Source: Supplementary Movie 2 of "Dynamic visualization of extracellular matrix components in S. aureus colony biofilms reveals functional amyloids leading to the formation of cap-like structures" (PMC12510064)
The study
The authors grow S. aureus colonies on agar containing the optotracer EbbaBiolight 680 (Ebba680), a small molecule that fluoresces red when bound to its target, and follow colony growth and extracellular matrix over time.

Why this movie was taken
It is the dye-free control. Wild-type strain SH1000 is grown on tryptic soy agar without Ebba680, for comparison with the same strain on agar with it. A 10 µl drop of exponential-phase culture was placed at the centre of one well of a 6-well plate and kept at 37 °C in an automated microscope (1.25x objective). Grey is brightfield; any red would be the Ebba680 fluorescence channel (the legend does not say whether it is overlaid here). Each image is an 8x5 matrix of fields stitched to show the whole well, so tile edges may show; the paper calls regular white dots in a similar image optical reflections. Images every 30 min for 24 h; clock at top right. Scale bar 10000 µm.

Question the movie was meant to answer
How do the size and appearance of the inoculated area change over 24 h without the dye, and is there any red signal?

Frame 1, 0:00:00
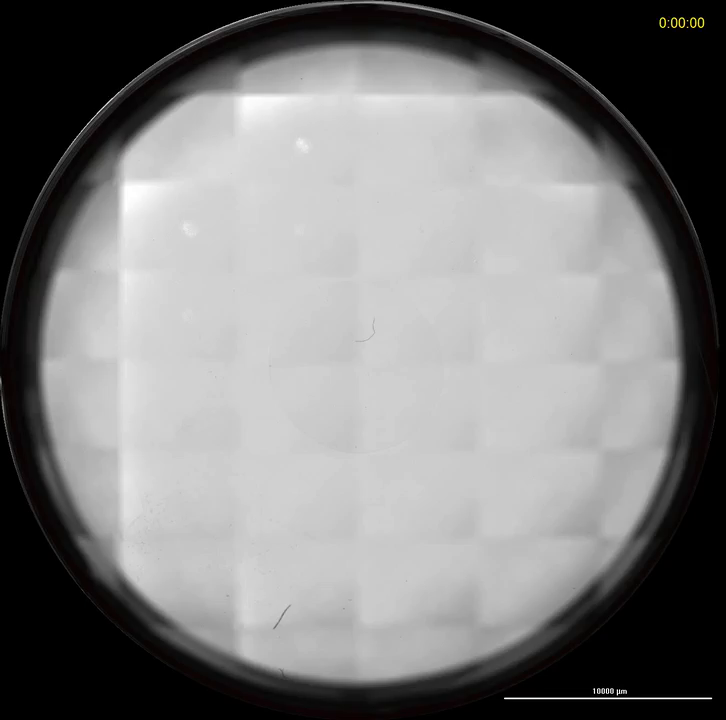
The system is a founding population of *Staphylococcus aureus* SH1000 on nutrient agar, about to build a colony biofilm. The cells are non-motile cocci about 1 µm across, fed from below by diffusion through the agar and supplied with oxygen from above. In such colonies, cells divide and stay together, held by surface proteins and a matrix that can include polysaccharide, protein and extracellular DNA. Growth first fills the area wetted by the drop. Later spread comes mainly from dividing cells near the edge pushing outward, while crowded interior cells run short of nutrients and oxygen.

Without Ebba680, this control asks how the colony grows undisturbed by dye, and whether cells, matrix or agar give any red signal of their own, for example by autofluorescence.

At time zero the inoculum is still too thin to scatter or absorb much light. Only a faint, incomplete circular outline, roughly 8.4 mm across near the well centre, marks what is probably the edge of the drop; its interior is less than 1% darker than the bare agar. That transparency does not mean the cells are absent: exponential-phase bacteria should be there, but individual cocci cannot be resolved at this magnification. Inoculum and agar give no red signal. The fluorescence channel is probably overlaid, because the plastic wall of the well carries a faint red cast, much as it does in the matching movie with dye.

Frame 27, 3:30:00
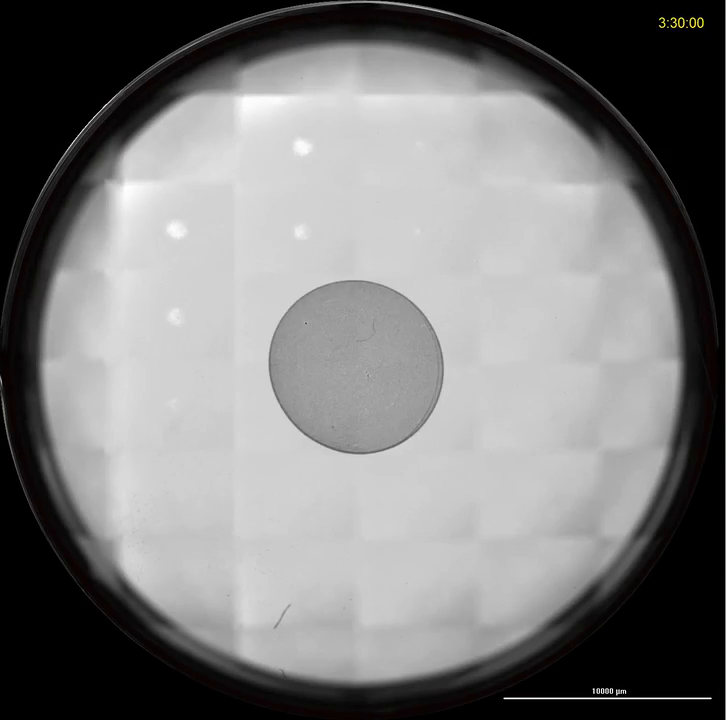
The founding cells are multiplying in place, turning an invisible inoculum into a continuous bacterial lawn. The inoculated disc is barely perceptible for the first half hour and distinct by 1:30. The light it removes at least doubles every half hour from 1:00 to 2:30. That fits exponential division: *S. aureus* in rich medium at 37 °C typically doubles about every half hour, and each doubling adds cells that scatter light away from the objective. From 2:30 to 3:30 the disc darkens by larger amounts but no longer doubles its opacity each half hour. Division may already be slowing, or cells that overlap may block less extra light each; brightfield darkness is not a cell count.

The disc stays about 8.4 mm wide, so the non-motile cocci are filling the drop's footprint and probably stacking upward rather than spreading. Its fine grain may reflect clusters merging unevenly. The darker rim, doubled along part of one side, probably records cells deposited at the contact line as the drop dried; better nutrient supply at the edge could add to it. No red signal accompanies this growth.

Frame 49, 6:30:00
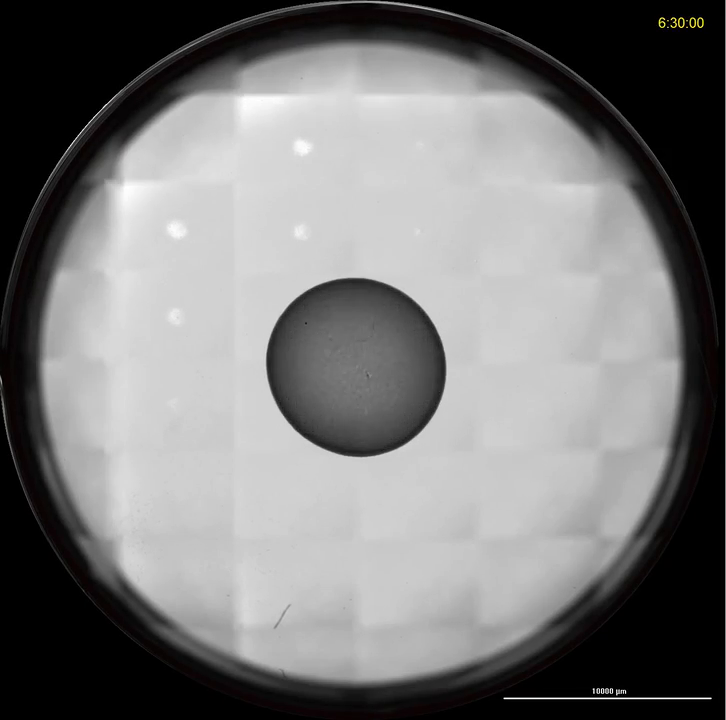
The lawn is becoming a thicker colony whose margin is now outgrowing its interior. The whole disc darkens quickly until about 5:00–5:30; after that the centre darkens much more slowly, while a broad peripheral band keeps darkening inward from the rim. Marginal cells draw nutrients from unused agar outside the colony, whereas central cells share a depleting supply beneath them and, as layers thicken, oxygen that neighbours above consume first. The interior is therefore probably slowing earlier. A sloping colony edge that bends light out of the objective could also darken the band, so it is not proof of more cells there.

Spread begins by about 4:00 and is slow: the diameter rises from about 8.4 to 8.6 mm, roughly 35 µm per hour on each side. On soft agar *S. aureus* can instead spread passively at about 100 µm per minute, but it does not on firm 1.5% agar (PMC4850448). The slow advance here fits non-motile cocci being pushed outward by division. The doubled rim, still traceable at 5:00, merges into one dark band by about 6:00, probably as growth fills in between the drying lines. The dense colony still shows no red signal.

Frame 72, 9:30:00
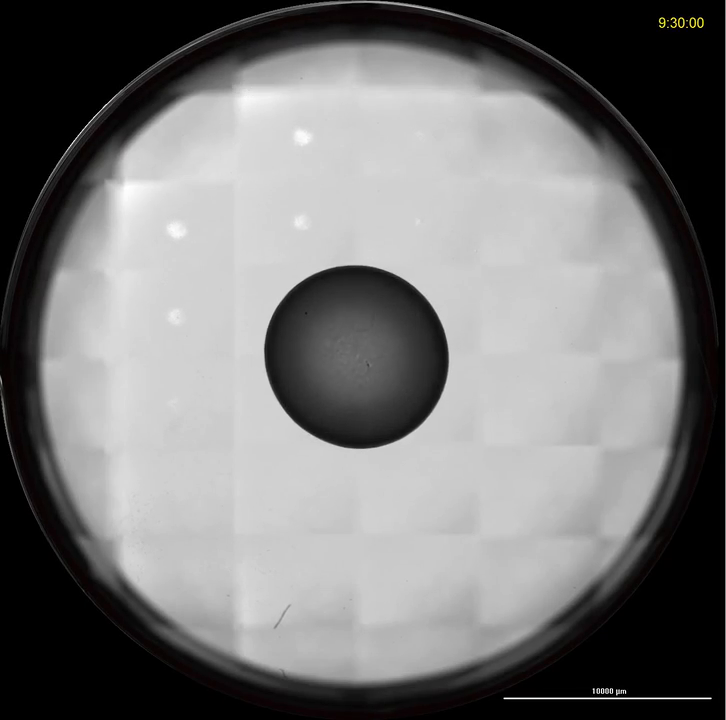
The colony is putting on material mainly in its outer zone while its middle changes much less. The dark peripheral band deepens steadily and extends inward, narrowing the pale middle from about 6.3 to 5.2 mm, while the centre itself dims only modestly, leaving a smooth gradient from rim to middle. This strengthens the idea that marginal cocci, with fresh agar beside them, keep dividing while interior cells slow as nutrients and oxygen run short. A steepening edge that refracts light away could still produce much of this contrast, and matrix or staphyloxanthin pigment might add to it.

Outward spread stays slow and even: the diameter rises from about 8.63 to 8.85 mm, roughly 36 µm per hour on each side, the same as before. Fine marks inside the colony keep their relative positions, so there is no sign of the whole lawn stretching; expansion probably comes from division near the edge. The brief notch in the margin at 7:00 and 8:00 is a stitching mismatch, not an outgrowth. No red signal appears.

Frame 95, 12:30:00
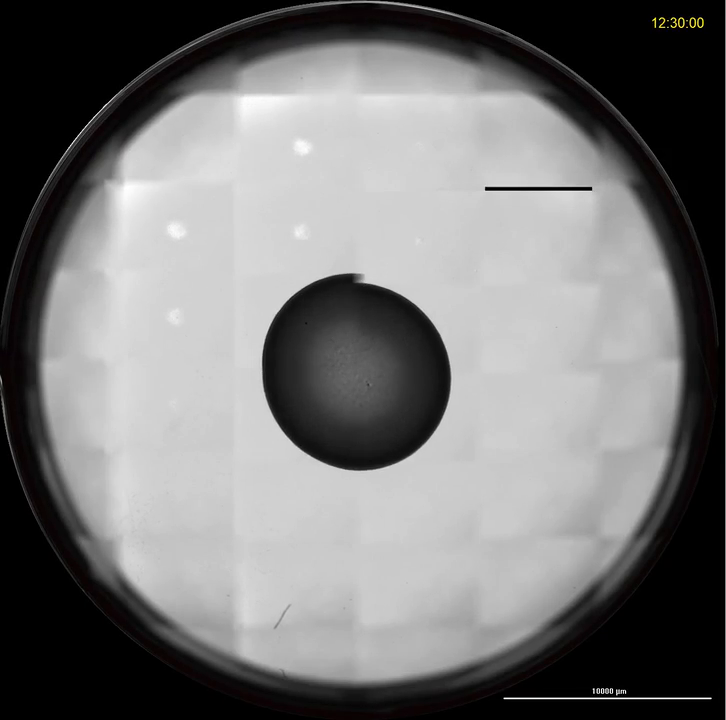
The colony has settled into slow, steady edge-driven growth rather than exponential filling. Its width, the dimension least affected by stitching, rises from about 8.85 to 9.05 mm, or roughly 33 µm per hour on each side, hardly less than before. Nearly constant radial advance is what one expects if only a marginal zone drives expansion while the interior contributes little outward push. Nutrient need not set that zone's width: in *E. coli* colonies, mechanics turns growth behind a narrow edge zone upward, and radial speed does not depend on sugar supply (PMC12106844). Whether this holds for round cocci is a guess.

The dark outer zone keeps extending inward, so the paler middle shrinks and dims slightly, although its fine marks persist. The outer colony is probably still thickening, with matrix or staphyloxanthin, which *S. aureus* typically accumulates as growth slows, as possible contributors; brightfield cannot separate these. The stepped margin and apparent lengthening at 12:00–12:30 are tile misalignment, not a lobe or asymmetric growth. Even this dense, aging colony gives no visible red signal.

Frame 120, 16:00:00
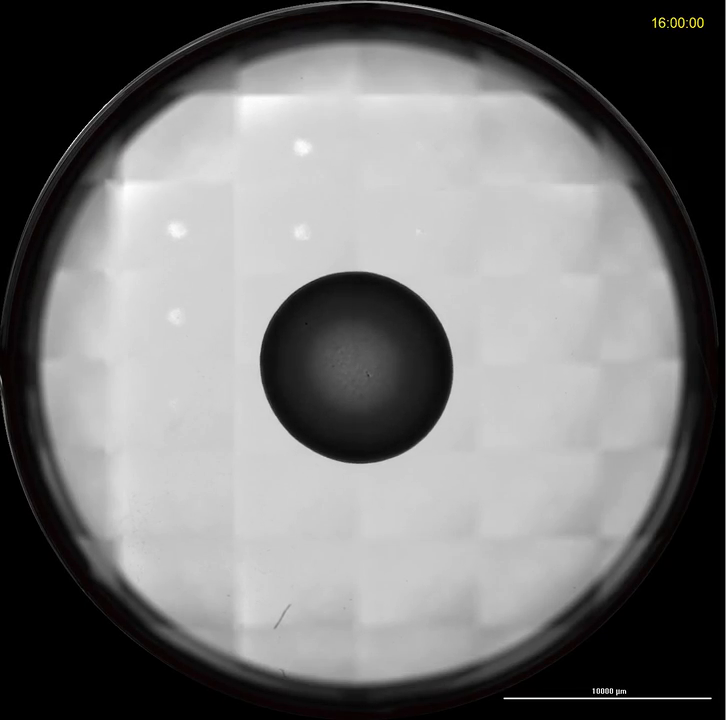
The colony continues its slow, edge-driven expansion, with the marginal cocci still dividing and so still fed. Its width rises from about 9.05 to 9.25 mm, or roughly 32 µm per hour on each side, close to the previous interval and slightly below the 36 µm per hour of the first hours of spread. At 14:30 and 16:00 the colony is nearly circular, confirming that the stepped, lengthened outline at other times was tile misalignment and that spread is even all round.

The dark outer zone still encroaches on the paler middle, which narrows from about 4.7 to 4.2 mm, almost as much as in the previous interval; the outer colony is therefore probably still thickening inward. A dark speck inside the outer zone keeps its distance from a mark near the centre while the rim moves away from it. This fits new area being added near the edge. The speck was not visible at the start and darkened as the lawn grew, so it is probably a dense clump of cells within the colony, although an object on the agar remains possible. There is still no visible red signal.

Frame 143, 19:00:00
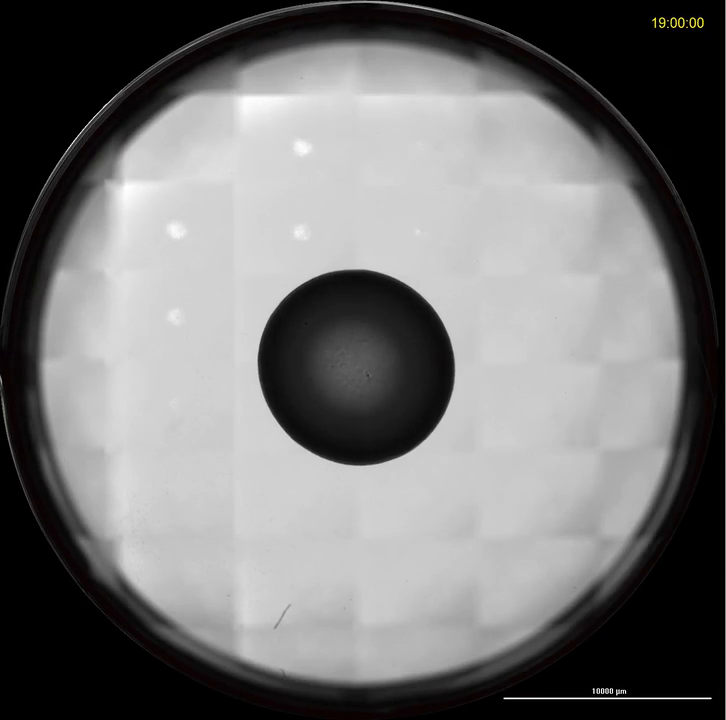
The colony is still expanding at its margin at 19 hours, only a little more slowly than when spread began. Its width rises from about 9.25 to 9.45 mm, and its height increases by about the same amount, giving roughly 32 µm per hour of even outward spread, against about 36 in the first hours. Marginal cocci therefore probably still draw enough nutrient from unused agar to divide and push neighbours outward.

The interior is approaching a steady state: the pale middle narrows only from about 4.2 to 4.0 mm and its centre barely dims. That fits little net growth in the centre, but brightfield could miss slow thickening, matrix build-up or cell turnover in such a dense layer. The speck in the outer zone keeps its spacing from the central mark but loses contrast, perhaps because material around or over it is becoming more opaque. No red signal is visible to the eye. A trace of red excess, only about 1% of what the dye-grown colony reaches, is measurable in a small part of the outer zone from 18:00; it could be weak autofluorescence or video rounding.

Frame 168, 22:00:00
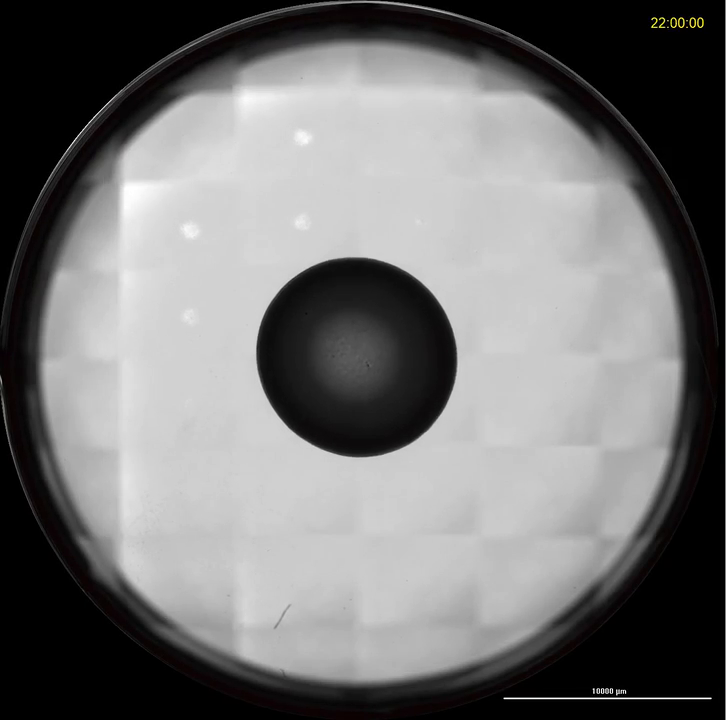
The colony keeps creeping outward at 22 hours, still driven by division near its edge. Its width and height both rise by about 0.17 mm, the width from 9.45 to 9.6 mm, or 30 µm per hour on each side. Taken with the earlier intervals, this is a real but mild slowing from about 36 µm per hour early on. Nutrient loss or drying of the agar could each contribute. The brief notches and the displacement of the whole colony are tile misalignment, not movement or lopsided growth.

Such slow spread needs few dividing cells: if marginal cocci still doubled every half hour, a pushing zone only about 20–25 µm wide would suffice. Slower division across a wider band, or growth partly diverted upward, would fit equally well. Since 3:30 the colony has added only about 30% to its footprint.

The pale centre and dark outer zone barely change, consistent with a slow or stationary interior, though continued thickening could be hidden. No red signal is visible to the eye; the trace excess spreads as a thin arc along one side of the dark outer zone but stays at about 1–3% of the level in the dye-grown colony.

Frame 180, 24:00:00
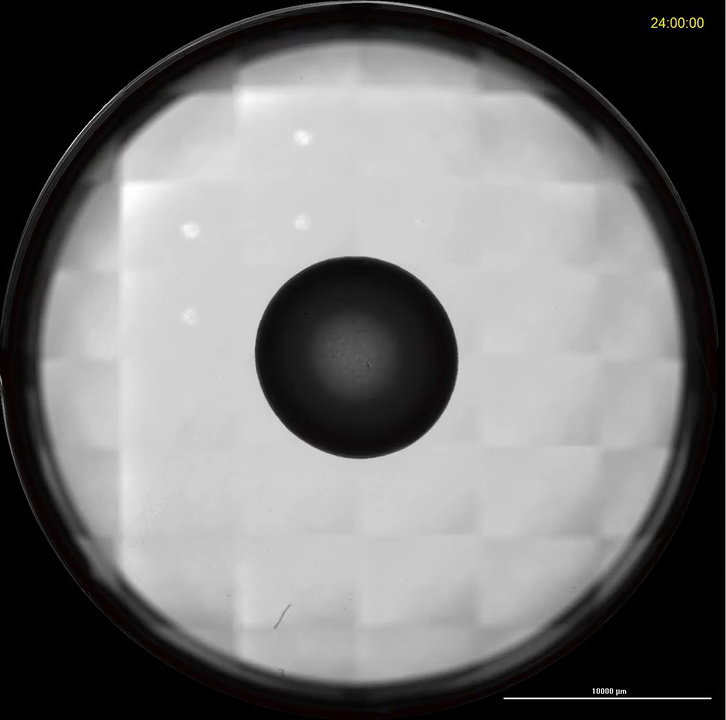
The colony ends the 24 hours still expanding, so its marginal cocci have not exhausted the surrounding agar. Width rises from about 9.6 to 9.75 mm, and height by as much, roughly 29 µm per hour on each side. This matches the previous interval and keeps the mild slowdown from the roughly 36 µm per hour of the first hours. The pale centre and dark outer zone are essentially unchanged, consistent with an interior near stationary phase, although slow thickening or matrix turnover would not show.

Overall, the non-motile cells first filled the drop's footprint by rapid division, then added only about 0.65 mm of radius over some 20 hours, remaining a compact, nearly circular colony.

No red signal is visible to the eye in cells, matrix or agar at any time. At most, a trace in an arc of the outer zone after 18:00 reaches about 1–3% of the signal of the dye-grown colony, whose bright outer ring therefore comes almost entirely from Ebba680 rather than autofluorescence. This assumes that both movies show the fluorescence channel at comparable settings, as the similar faint red cast of their plastic well walls suggests.

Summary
Non-motile *S. aureus* cocci turned a drop of culture into a compact colony biofilm, fed from the agar below and supplied with oxygen from above. The founding cells were too sparse to see at 0:00. The inoculated disc was distinct by 1:30, and its opacity at least doubled every half hour from 1:00 to 2:30 at a constant width of about 8.4 mm, as expected if cells divided within the drop's footprint. The whole disc darkened quickly until about 5:00–5:30. The margin then outgrew the interior: an outer zone kept darkening and widening inward while the centre changed much less. Probably marginal cells used fresh agar while crowded interior cells ran short of nutrients and oxygen. Spread began by about 4:00. The colony reached about 8.6 mm at 6:30, 9.05 mm at 12:30, 9.45 mm at 19:00 and 9.75 mm at 24:00, its edge slowing mildly from about 36 to 30 µm per hour. It stayed nearly circular, and its appearance changed only slightly after 16:00.

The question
The movie answers size and appearance clearly. Without dye, the inoculated area goes from nearly invisible (0:00) to a uniform lawn (3:30), then to a dark, circular colony with a paler centre (12:30–24:00). Diameter rises from about 8.4 to 9.75 mm, adding roughly a third to the area; 6:30, 19:00 and 24:00 show this best, because tile misalignment distorts 12:30. No red is visible to the eye in cells, matrix or agar. A trace in part of the outer zone after 18:00 reaches only about 1–3% of the signal in the matching dye movie, and may be weak autofluorescence or video rounding. The channel is probably overlaid at a similar scale, since the plastic well walls carry a similar faint red cast in both movies. In the dye movie the same strain turns red in its outer zone from about 5:30. That colony widens by about 1.25 mm from 3:30 to 24:00, against 1.3 mm here, so the dye does not visibly hold back spread, though this is one colony of each.

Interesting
1. Radial advance is nearly constant, which suggests that a narrow marginal zone drives spread. I am confident of the slow advance and its mild slowing, but not of the zone's width or what limits it. In *E. coli* colonies mechanics, not nutrient supply, sets radial speed (PMC12106844). The dye-free *agr* mutant colony, regulatory-deficient in quorum sensing, widens about as fast, so *agr*-dependent surfactant spreading is probably not the driver. Pulse-labelling new cell walls with a fluorescent D-amino acid, or varying nutrient concentration, would test it.

2. The centre stays paler than the outer zone from about 6:30. The outer colony may be thicker or richer in matrix or pigment, or its slope may simply bend light away. The dye movie's signal is also strongest in the outer zone and weakest in the centre, which favours more cells or dye target there. The pattern is certain, its cause is not. Optical profilometry or sectioning would measure thickness; a staphyloxanthin-deficient *crtM* mutant would test pigment.

3. A speck in the outer zone keeps its spacing from a mark near the centre within about 1% from 3:00 to 24:00, while the nearby rim moves about 0.8 mm away. The speck darkened with the lawn, so it is probably a clump of cells and the interior probably does not stretch; the marks could still lie on the agar, so my confidence is moderate. Fluorescent beads mixed into the inoculum, or mosaics of two labelled strains, would show whether interior cells move.

